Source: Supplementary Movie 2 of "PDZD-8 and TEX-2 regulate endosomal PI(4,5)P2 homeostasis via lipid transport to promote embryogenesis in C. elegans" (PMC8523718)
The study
The authors knock out lipid transfer proteins that carry an SMP domain in C. elegans, film the one-cell embryo, and ask whether these proteins affect where the phosphoinositide PI(4,5)P2 is found in the cell.

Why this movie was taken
PI(4,5)P2 is normally enriched in the plasma membrane, which is also associated with non-muscle myosin II (NMY-2), the motor that controls contractility of the cortex. The authors filmed both together in a live early embryo from a quadruple knockout lacking all four SMP proteins (pdzd-8; tex-2; tmem-24; esyt-2). There is no wild-type embryo in this movie. Left panel: mCherry::PH-PLCδ1 (red), a PI(4,5)P2 biosensor. Middle panel: NMY-2::GFP (green), myosin II. Right panel: the two merged; overlap looks yellow. All panels show the same embryo in its equatorial plane by spinning disc confocal microscopy, one image every 5 s; the printed clock (min:s) runs from 00:00 to 07:10. The stated image size is 56.54 × 39.82 µm, which fits the shape of one panel.

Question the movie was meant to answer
Where in the embryo are the PI(4,5)P2 marker and myosin II, do their positions coincide, and does this change over time?

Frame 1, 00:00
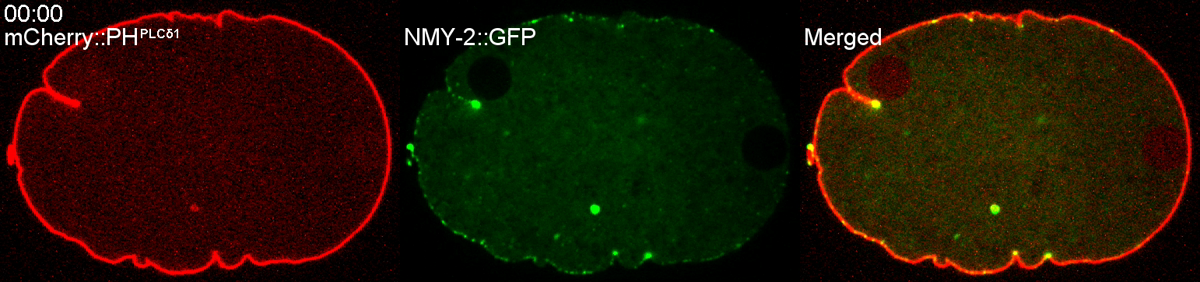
This is a one-cell *C. elegans* embryo in which a PI(4,5)P2-rich plasma membrane lies over a contractile actomyosin cortex. The PH-PLCδ1 probe binds PI(4,5)P2 on the membrane's inner face, while NMY-2 pulls on cortical actin. In wild-type zygotes, a cue from the sperm centrosome lowers posterior contractility, and cortical flow carries myosin and anterior PAR proteins forward. SMP proteins are thought to move lipids between membranes at contact sites, so the quadruple knockout tests whether PI(4,5)P2 still stays at the plasma membrane without them.

The embryo appears to be in polarity establishment. Two pronuclei, which exclude NMY-2, are still far apart: the probable maternal one near the polar-body end (anterior), the probable paternal one against the opposite cortex. The posterior membrane is already smooth and poor in myosin, while the anterior and lateral cortex ruffles and carries NMY-2 foci. PI(4,5)P2 marker lines the whole periphery with little cytoplasmic signal, so it is not confined to myosin-rich cortex. Both markers meet at fold tips, notably the deep anterior infolding, whose thick PH signal may simply be two apposed membranes. An internal spot carrying both is probably a fold in cross-section or internalised membrane; one plane cannot distinguish these.

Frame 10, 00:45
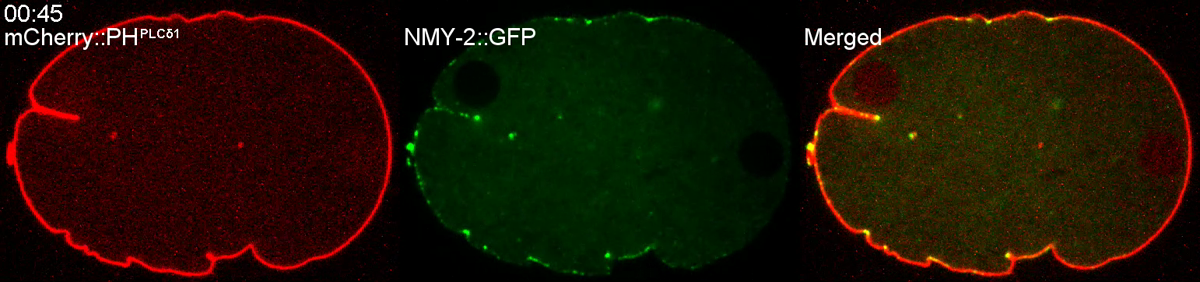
The anterior cortex keeps pulling while the posterior stays relaxed. The deep infolding's mouth slides about 3 µm toward the polar body, mostly after 00:20, and the fold straightens and lengthens slightly. The maternal pronucleus beside it drifts about 2 µm the same way, so cortex and nearby cytoplasm move together. This fits anterior-directed cortical flow, though local contraction could also drag them. The large NMY-2 focus at the fold's tip shrinks without the fold reopening, so constriction there has probably eased while dots of myosin persist along its walls. On the lateral cortex, NMY-2 gathers into short-lived patches and the ruffles reshape within seconds. PI(4,5)P2 marker follows every fold and still lines the myosin-poor posterior.

The large internal NMY-2 body is gone by 00:20. A smaller one near the infolding gains a PH-marked ring about 1 µm across at 00:20; PH signal is lost at 00:25, NMY-2 fades at 00:30, and by 00:45 a spot in nearly the same place carries both again. The hollow profile favours a vesicle or a tubular infolding seen end-on, and the return could mean movement through the focal plane.

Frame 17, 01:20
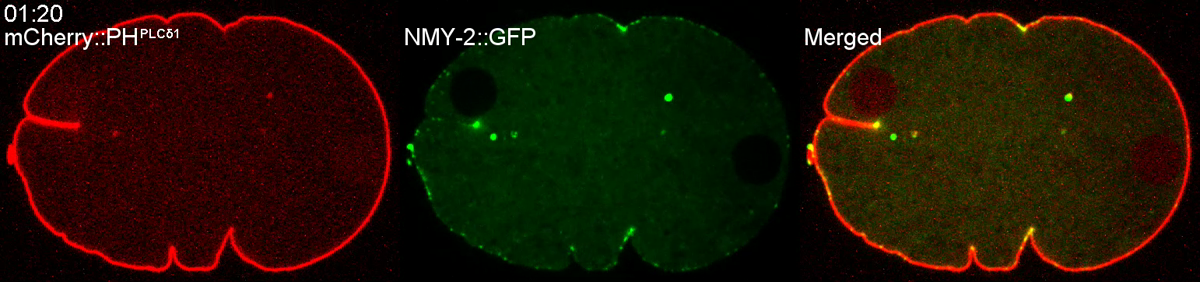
The embryo concentrates its contraction near mid-length, probably starting the pseudocleavage furrow at the boundary between contractile anterior and relaxed posterior, where it forms in wild type (PMC9799973). One lateral fold deepens by roughly 2-3 µm and shifts toward the anterior, while a notch forms almost opposite it, as expected if a ring of cortex is constricting. NMY-2 is concentrated at both tips, whereas the anterior-lateral ruffles flatten and their large foci give way to fine dots. A second fold rises just anterior to the deep one after 01:10, with less myosin. PI(4,5)P2 marker follows the membrane into every fold.

Beyond the anterior infolding, two small bodies hold their positions. The nearer carries PH signal at 00:55, gains NMY-2 at 01:00-01:05, loses PH signal by 01:15 and is NMY-2 only at 01:20; the farther keeps both. If the nearer is one vesicle, it recruits myosin and then loses PI(4,5)P2, since focal drift alone should not remove one marker while the other brightens. Deeper inside, a body about 1 µm across with bright NMY-2 and clear PH signal appears from 00:50. The pronuclei remain apart.

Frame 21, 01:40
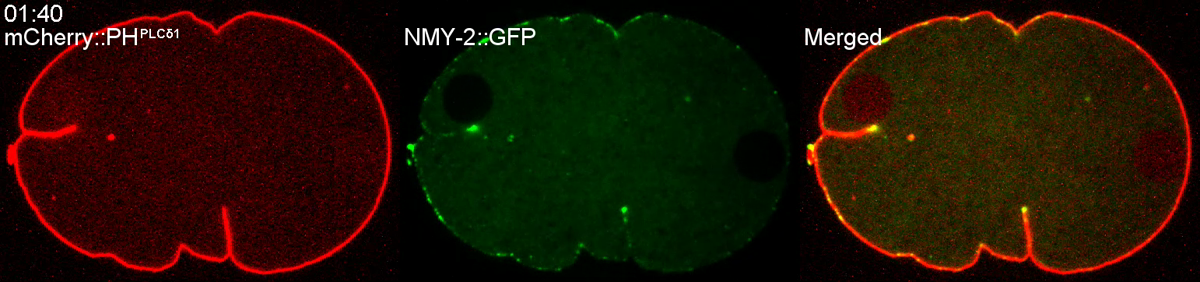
The cortex is still pulling one side of the probable pseudocleavage furrow inward. The deep lateral fold's tip advances about another 3 µm, and its walls close from a narrow V into one thick PH-marked line, probably two apposed membranes. NMY-2 condenses into a compact focus at the tip, with only sparse dots along the walls. The neighbouring anterior fold broadens and shifts toward the deep one, suggesting that cortex between them is being drawn in. The opposite notch barely deepens, so ingression is strongly one-sided. The pronuclei remain far apart.

Inside, the NMY-2 body beside the anterior infolding shrinks steadily and almost vanishes, as does the deeper one. The PH-rich body beside the first persists, making whole-embryo focal drift a weaker explanation. This supports a guess that internalised vesicles lose PI(4,5)P2 first and then shed myosin, though individual movement out of plane remains possible. Small PH-only spots appear near the anterior cortex and the posterior side, perhaps earlier-stage vesicles.

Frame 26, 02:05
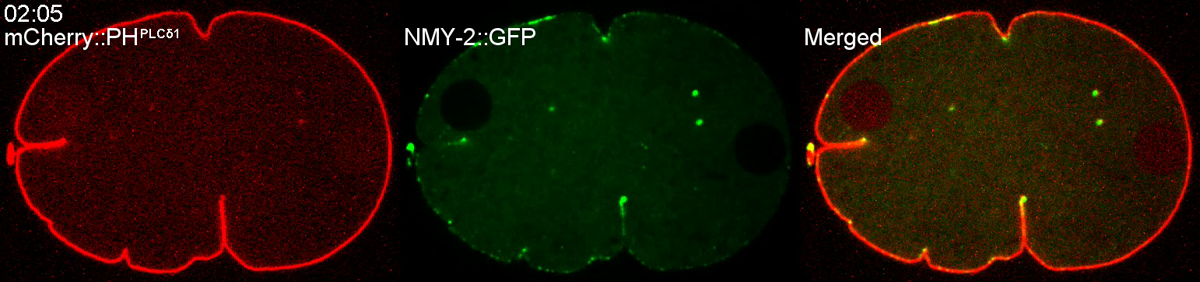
The embryo keeps constricting near mid-length, and the side that lagged now joins in. The opposite notch sharpens, deepens by roughly 1 µm and shifts about 1.5-2 µm anteriorly, with NMY-2 gathering at its tip. The deep fold advances only another 1.5-2 µm, and its myosin focus brightens after 02:00. Its anterior neighbour flattens, probably as slack cortex is drawn in, while a new small fold rises farther anteriorly. The infolding by the polar body instead shortens by about 1.5 µm as its tip myosin fades, consistent with released tension.

PI(4,5)P2 marker still lines the whole periphery. Inside, two NMY-2-bright bodies lie in the posterior half by 01:50. One continues the track of the deep body that had nearly vanished at 01:40, so it has recovered, and both carry flickering PH signal that is clear at 01:55-02:00. The PH-rich body near the infolding fades, briefly recovers at 02:00, then disappears. These rebounds mean that a single disappearance cannot be read as loss of PI(4,5)P2 or of myosin; movement through focus or repeated rounds of recruitment are both plausible.

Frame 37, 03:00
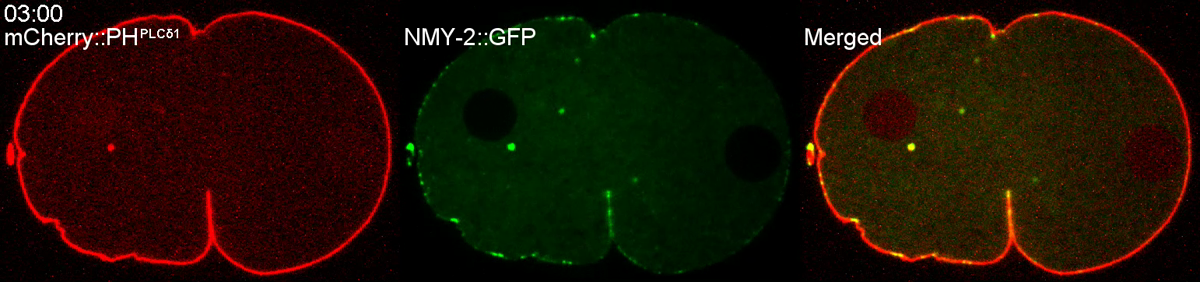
The maternal pronucleus begins migrating toward the paternal one while the cortex still contracts unevenly. It makes no posterior headway until about 02:30, then travels roughly 3 µm posteriorly by 03:00. In other *C. elegans* zygotes, dynein pulls it along sperm-aster microtubules, though cytoplasmic flow may contribute here.

The polar-body infolding retracts steadily from about 6-7 µm to a stub, so its membrane has rejoined the surface; loss of tip tension or stretching by neighbouring cortex could drive this. The deep pseudocleavage fold remains and its tip shifts about 2 µm anteriorly, while NMY-2 spreads from the tip focus along its walls. The opposite notch narrows and deepens by another 1 µm until about 02:40 around a bright NMY-2 focus, then becomes shallower with less myosin by 03:00, and the nearby lateral fold flattens.

PI(4,5)P2 marker still lines the periphery. The body beyond the retracting infolding reappears at 02:15 close to where it was lost, and keeps both markers through 03:00. It is therefore probably one long-lived vesicle that had left the plane or briefly lost its markers; it does not visibly pinch off the fold. The double-positive posterior bodies fade or leave the plane.

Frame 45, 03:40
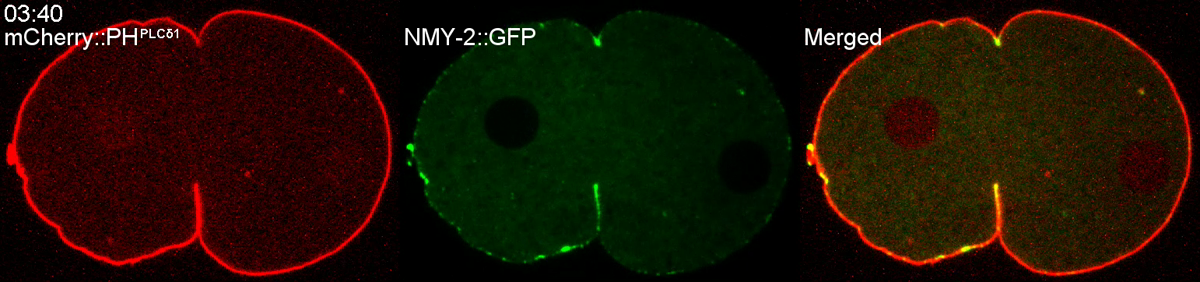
The embryo now tightens the probable pseudocleavage furrow from both sides while both pronuclei migrate. The maternal pronucleus continues about 3 µm posteriorly, and the paternal one leaves the posterior cortex, moving roughly 2 µm, partly anteriorly. Its growing asters probably push it off the cortex while dynein draws in the maternal one, but microtubules are not labelled.

The opposite notch flattens further and loses its myosin focus by 03:20, then re-sharpens and deepens by almost 2 µm around a new bright focus, so its weakening was temporary. The deep fold gains about 1 µm and shifts almost 2 µm anteriorly until the two tips nearly face each other, about 19 µm apart, as expected for one constricting ring. NMY-2 strengthens along its inner half. A myosin patch also grows just anterior to its base, and that flank pulls inward, suggesting local contraction.

PI(4,5)P2 marker remains continuous along the periphery, whether myosin is dense or sparse. Inside, the double-positive anterior body dims at 03:15, rebounds at 03:25 and shows only faint NMY-2 at 03:30 before vanishing. Beyond the fold, a body with both markers appears at 03:10-03:20, whereas only PH signal is seen nearby at 03:40. The two markers therefore do not leave internal membranes in one fixed order here.

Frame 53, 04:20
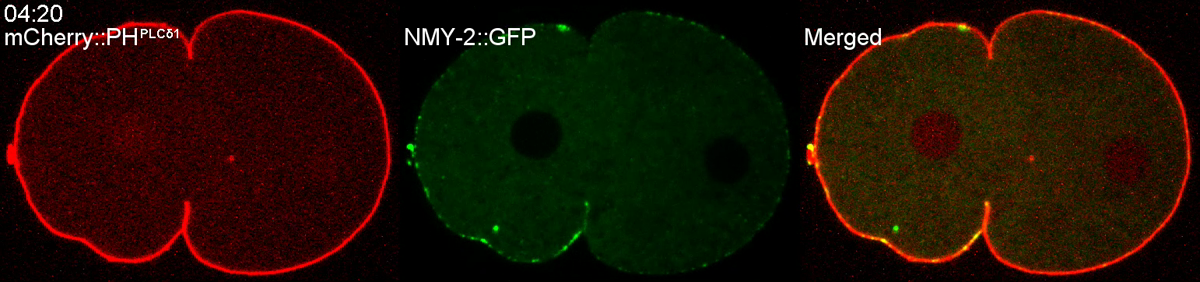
The probable pseudocleavage furrow starts to lose its motor, and its deeper side gives way. The deep fold's tip begins to withdraw at about 03:45, when its NMY-2 focus is still bright; the focus dims only after 04:10, and the withdrawal then speeds up to a total of roughly 2.5 µm. The opposite notch loses its myosin focus by 04:10 yet lengthens inward by almost 2 µm. The gap between the two tips therefore stays near 19-20 µm: the constriction shifts sideways more than it opens, as if one side of a ring yields while tension elsewhere draws in the other. Local tip myosin cannot explain either movement; ring tension out of plane may. The myosin patch anterior to the deep fold shrinks, and a shallow dent appears farther along that flank.

PI(4,5)P2 marker stays on both furrows as NMY-2 leaves, showing that its membrane enrichment does not require dense local myosin. Near the dent, a PH-only spot at 03:45-03:55 is followed by a body carrying both markers at 04:10 and only NMY-2 by 04:20. If this is one vesicle, it recruits myosin and then loses PI(4,5)P2. Another PH-only spot lies beyond the furrow.

The maternal pronucleus moves nearly 4 µm posteriorly and inward, fastest at the end, and the paternal one about 2.5 µm anteriorly; roughly 27 µm separates their centres.

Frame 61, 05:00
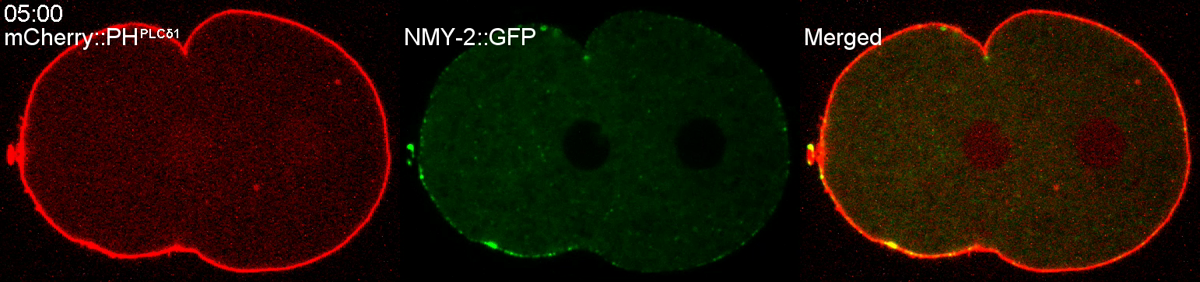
The embryo begins dismantling its pseudocleavage furrow, one side before the other, as the pronuclei close in. The deep fold retracts steadily by nearly 6 µm until only a stub remains at 05:00. PI(4,5)P2 marker stays on this membrane as it rejoins the surface, with little NMY-2 at the tip, so loss of contractile tension probably drives the relaxation. The opposite notch instead contracts again: NMY-2 refills its tip from 04:25 and stays bright to about 04:55, and the notch deepens by another 1 µm to its maximum near 04:45. It then shallows as the myosin fades and the slit opens into a V. Myosin also leaves the deep fold's anterior base, while a patch farther anteriorly on that flank brightens and the dent there flattens.

The maternal pronucleus creeps until 04:45, then covers about 5 µm in 15 s, whereas the paternal one moves more steadily, leaving their centres 16 µm apart. In other zygotes a slow phase gives way to a similar fast phase, to which force between pronucleus and sperm asters contributes (PMC5838244).

Inside, the NMY-2-only body dims at 04:25 and is gone by 04:35. PH spots recur in the posterior half, mostly without NMY-2.

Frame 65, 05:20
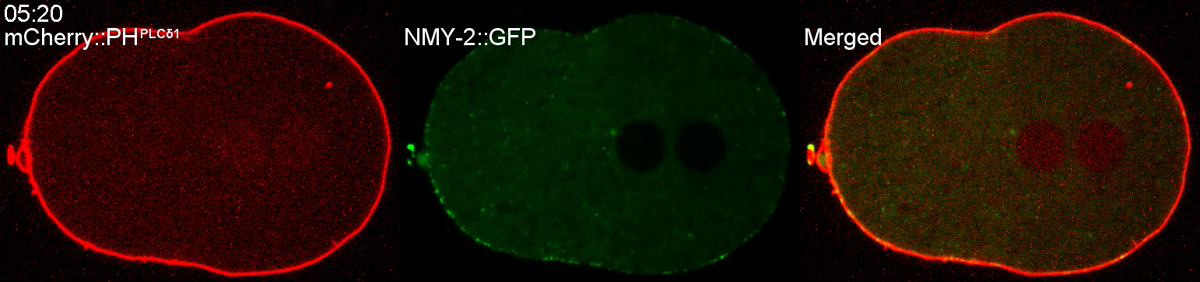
The embryo completes most of pronuclear approach as its pseudocleavage furrow smooths out. The maternal pronucleus travels nearly 8 µm posteriorly, fastest at 05:05-05:10 (about 4 µm), then stops by 05:15. The paternal one barely moves, so they come to lie side by side in the posterior half, with a gap of 1.5-2 µm in this plane. The abrupt stop fits arrival at the paternal pronucleus's centrosomes, which are unlabelled.

The remaining notch opens from a V to a shallow dent, and the opposite stub flattens. The anterior NMY-2 patch vanishes by 05:10, leaving fine cortical dots, while PI(4,5)P2 marker keeps lining the whole periphery. Beside the polar body, a small PH-lined loop opens around faint NMY-2, possibly a bleb filled with cytoplasm.

An NMY-2 body about 1 µm across, with weak PH signal, appears behind the maternal pronucleus at 05:10, and both markers fade by 05:20. Its sudden arrival and joint fading suggest movement through the plane; a posterior PH-only spot persists.

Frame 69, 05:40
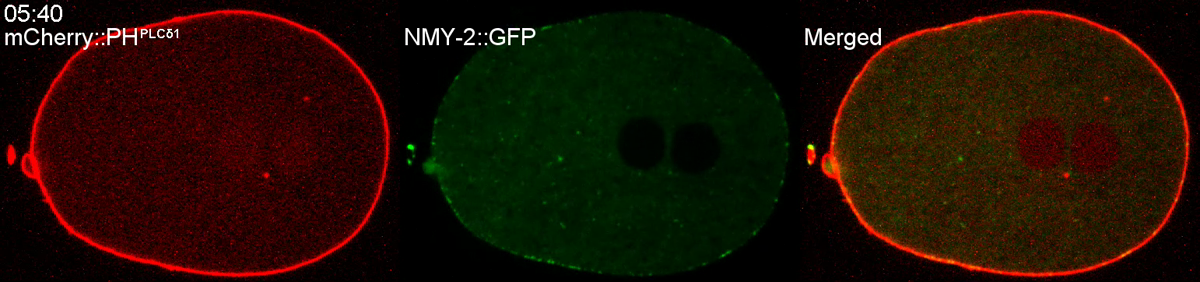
The embryo finishes relaxing its pseudocleavage furrow as the pronuclei settle together. The last dent fills out steadily and is nearly gone by 05:35, while the anterior half rounds up. NMY-2 stays in fine dots around the periphery, still denser over the anterior half, with no focus at the old furrow, as expected once constriction is released. PI(4,5)P2 marker still lines the smoothed membrane continuously.

The anterior membrane draws back about 1 µm, so the bleb no longer touches the polar body. NMY-2 haze fills the bleb's interior, supporting a cytoplasm-filled protrusion.

The pronuclei narrow their gap to under about 1 µm. Both shift posteriorly by roughly 1-1.5 µm at 05:25, then drift anteriorly after 05:30, perhaps the start of centration, though net displacement is still small.

Inside, an anterior NMY-2 body without PH signal appears brightly at 05:25, dims by 05:30 and lingers. PH-only spots persist near the pronuclei and in the posterior half. At 05:30 a faint body behind the maternal pronucleus carries both markers, in nearly the place where one faded at 05:20. Most bodies seen here carry one marker, but not all.

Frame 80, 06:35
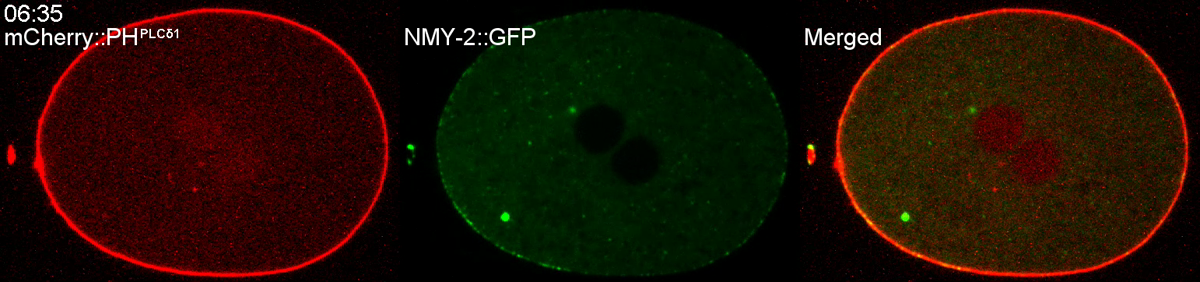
The embryo centres its pronuclear pair and begins turning it, confirming that the earlier drift was centration. The pair travels about 7 µm anteriorly to near mid-length, pausing around 06:00-06:10, while the gap closes to apparent contact. The line joining the pronuclei tilts unevenly: to about 30° off the long axis by 06:05, back to about 15° at 06:10, then steadily to about 40° by 06:35. In other zygotes, dynein pulling on astral microtubules drives this and aligns the spindle along the long axis; the swing back suggests competing pulls, or tumbling out of plane.

The bleb shrinks and collapses into a thickened membrane patch, probably retracted by the cortex beneath. PI(4,5)P2 marker still lines the whole periphery, and NMY-2 remains as fine dots, denser along part of the anterior flank.

A body beside the maternal pronucleus carries both markers from 05:45 to 06:25, moving anteriorly with it. At 06:30 its PH signal falls to about a third while NMY-2 stays bright; by 06:35 PH is undetectable and NMY-2 halves. This fits loss of PI(4,5)P2 followed by loss of myosin, although NMY-2 is near the display maximum and slight defocus could be hidden. An anterior NMY-2 body with little or no PH signal sharpens by 06:15 and persists.

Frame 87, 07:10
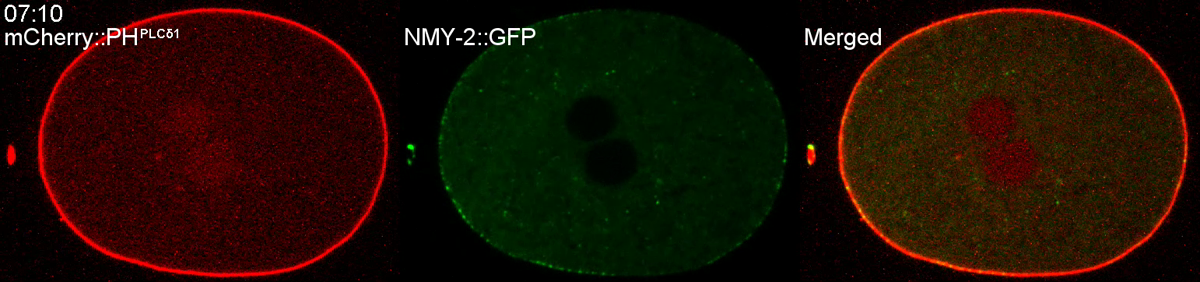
The embryo keeps rotating its joined pronuclei so that the centrosomes, which normally lie between them, can line up with the long axis. The line joining the pronuclei goes from about 40° to 65° off that axis, with a pause around 06:45-06:50, and the pair shifts roughly 2 µm anteriorly, mostly by 06:45, ending slightly past mid-length. Both pronuclei still exclude NMY-2, so envelope breakdown is not yet visible.

The thickened membrane left by the bleb smooths out. PI(4,5)P2 marker lines the whole periphery without gaps, although the membrane is too bright in this display to judge whether it is even. NMY-2 stays in fine cortical dots, about twice as strong over the anterior half as over the middle of the posterior half, so contractile polarity outlasts the furrow and the two markers share a location but not a pattern.

The bright anterior NMY-2 body shows weak PH signal at 06:40 and none afterwards; it is a cluster of small dots by 07:00 and nearly gone by 07:10, which looks more like break-up than simple defocus. PH-only spots flicker near the pronuclei. PI(4,5)P2 marker therefore stays predominantly at the plasma membrane throughout this knockout movie, although subtler differences would require a wild-type comparison.

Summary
In this quadruple-knockout zygote, a contractile NMY-2 cortex reshapes a PI(4,5)P2-rich plasma membrane during polarity establishment, then relaxes as the pronuclei meet. At 00:00 the anterior and lateral cortex ruffles and carries NMY-2 foci, while the posterior is smooth and myosin-poor, as the sperm cue arranges in wild type. From about 01:20 contraction concentrates near mid-length in a probable pseudocleavage furrow, deep on one side and shallow on the other. A separate infolding near the polar body retracts by 03:00. By 03:40 the furrow tips nearly face each other with strong NMY-2. The deep fold then withdraws while the opposite notch advances until about 04:45, with a second burst of tip myosin; the deep fold is a stub by 05:00, and the last dent is almost gone by 05:35. The maternal pronucleus starts migrating around 02:30, accelerates after 04:45 and stops beside the paternal one by 05:15. The pair then centres and rotates, unevenly, until 07:10, probably pulled by dynein on unlabelled microtubules. NMY-2 remains denser anteriorly. No cytokinesis is seen.

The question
PI(4,5)P2 marker lines the whole plasma membrane from 00:00 to 07:10, including every fold. NMY-2 shares this periphery but is patchy and dynamic: foci at ruffles and fold tips (00:00, 01:40), dense along the furrow (03:40), and fine dots later (05:20, 07:10). The two coincide at contractile sites, but PH signal also covers myosin-poor membrane and remains when furrow myosin leaves (04:10-05:00). They also coincide on some internal bodies about 1 µm across (01:10, 03:00, 06:20). The movie clearly answers where the markers lie in this embryo. It answers only partly whether SMP proteins matter: gross plasma-membrane enrichment persists without them, but the PH membrane saturates the display and no wild type is shown here. In the paper's Supplementary Movie 1, internal PH-marked bodies are detectable in 88% of the first 90 frames of the knockout and 12% of wild type; Supplementary Movie 3 shows the same tendency for NMY-2 bodies. With one embryo each, this suggests that the loss shows up on internal membranes rather than at the surface. Other work describes PDZD-8 and TEX-2 as limiting endosomal PI(4,5)P2 together with the phosphatases OCRL-1 and UNC-26 (PMC11891140).

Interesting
First, the furrow ingresses mainly from one side, and from 03:45 to 04:20 the constriction shifts sideways, with the tips staying 19-20 µm apart while one withdraws and the other advances. A tilted or unevenly contractile ring could explain this. Wild-type embryos in the companion movies can also furrow unevenly, so it need not be a mutant effect. Three-dimensional imaging and local laser cuts would test it.

Second, several internal bodies gain NMY-2 and then lose PH signal before myosin (00:55-01:35, 03:45-04:30, 06:25-06:40). They could be vesicles on which PI(4,5)P2 recruits contractile proteins until phosphatases remove it. In Supplementary Movie 5, where OCRL-1 and UNC-26 are also reduced, a vesicle instead keeps PH signal after NMY-2 leaves. I have moderate confidence: other bodies rebound, not all follow this order, and nothing here marks endosomes. Fast volumetric tracking with RAB-5 and RAB-7 in wild type and mutants could separate these.

Third, the anterior membrane forms a PH-lined, NMY-2-filled bleb beside the polar body around 05:20, which collapses by 06:35 as the anterior rounds up. Released tension or weak membrane-cortex attachment could produce it. A similar NMY-2-filled protrusion appears on the anterior of the wild-type embryo in Supplementary Movie 3 as its furrow relaxes, so the knockout is probably not the cause. Actin and ERM-1 imaging would help.

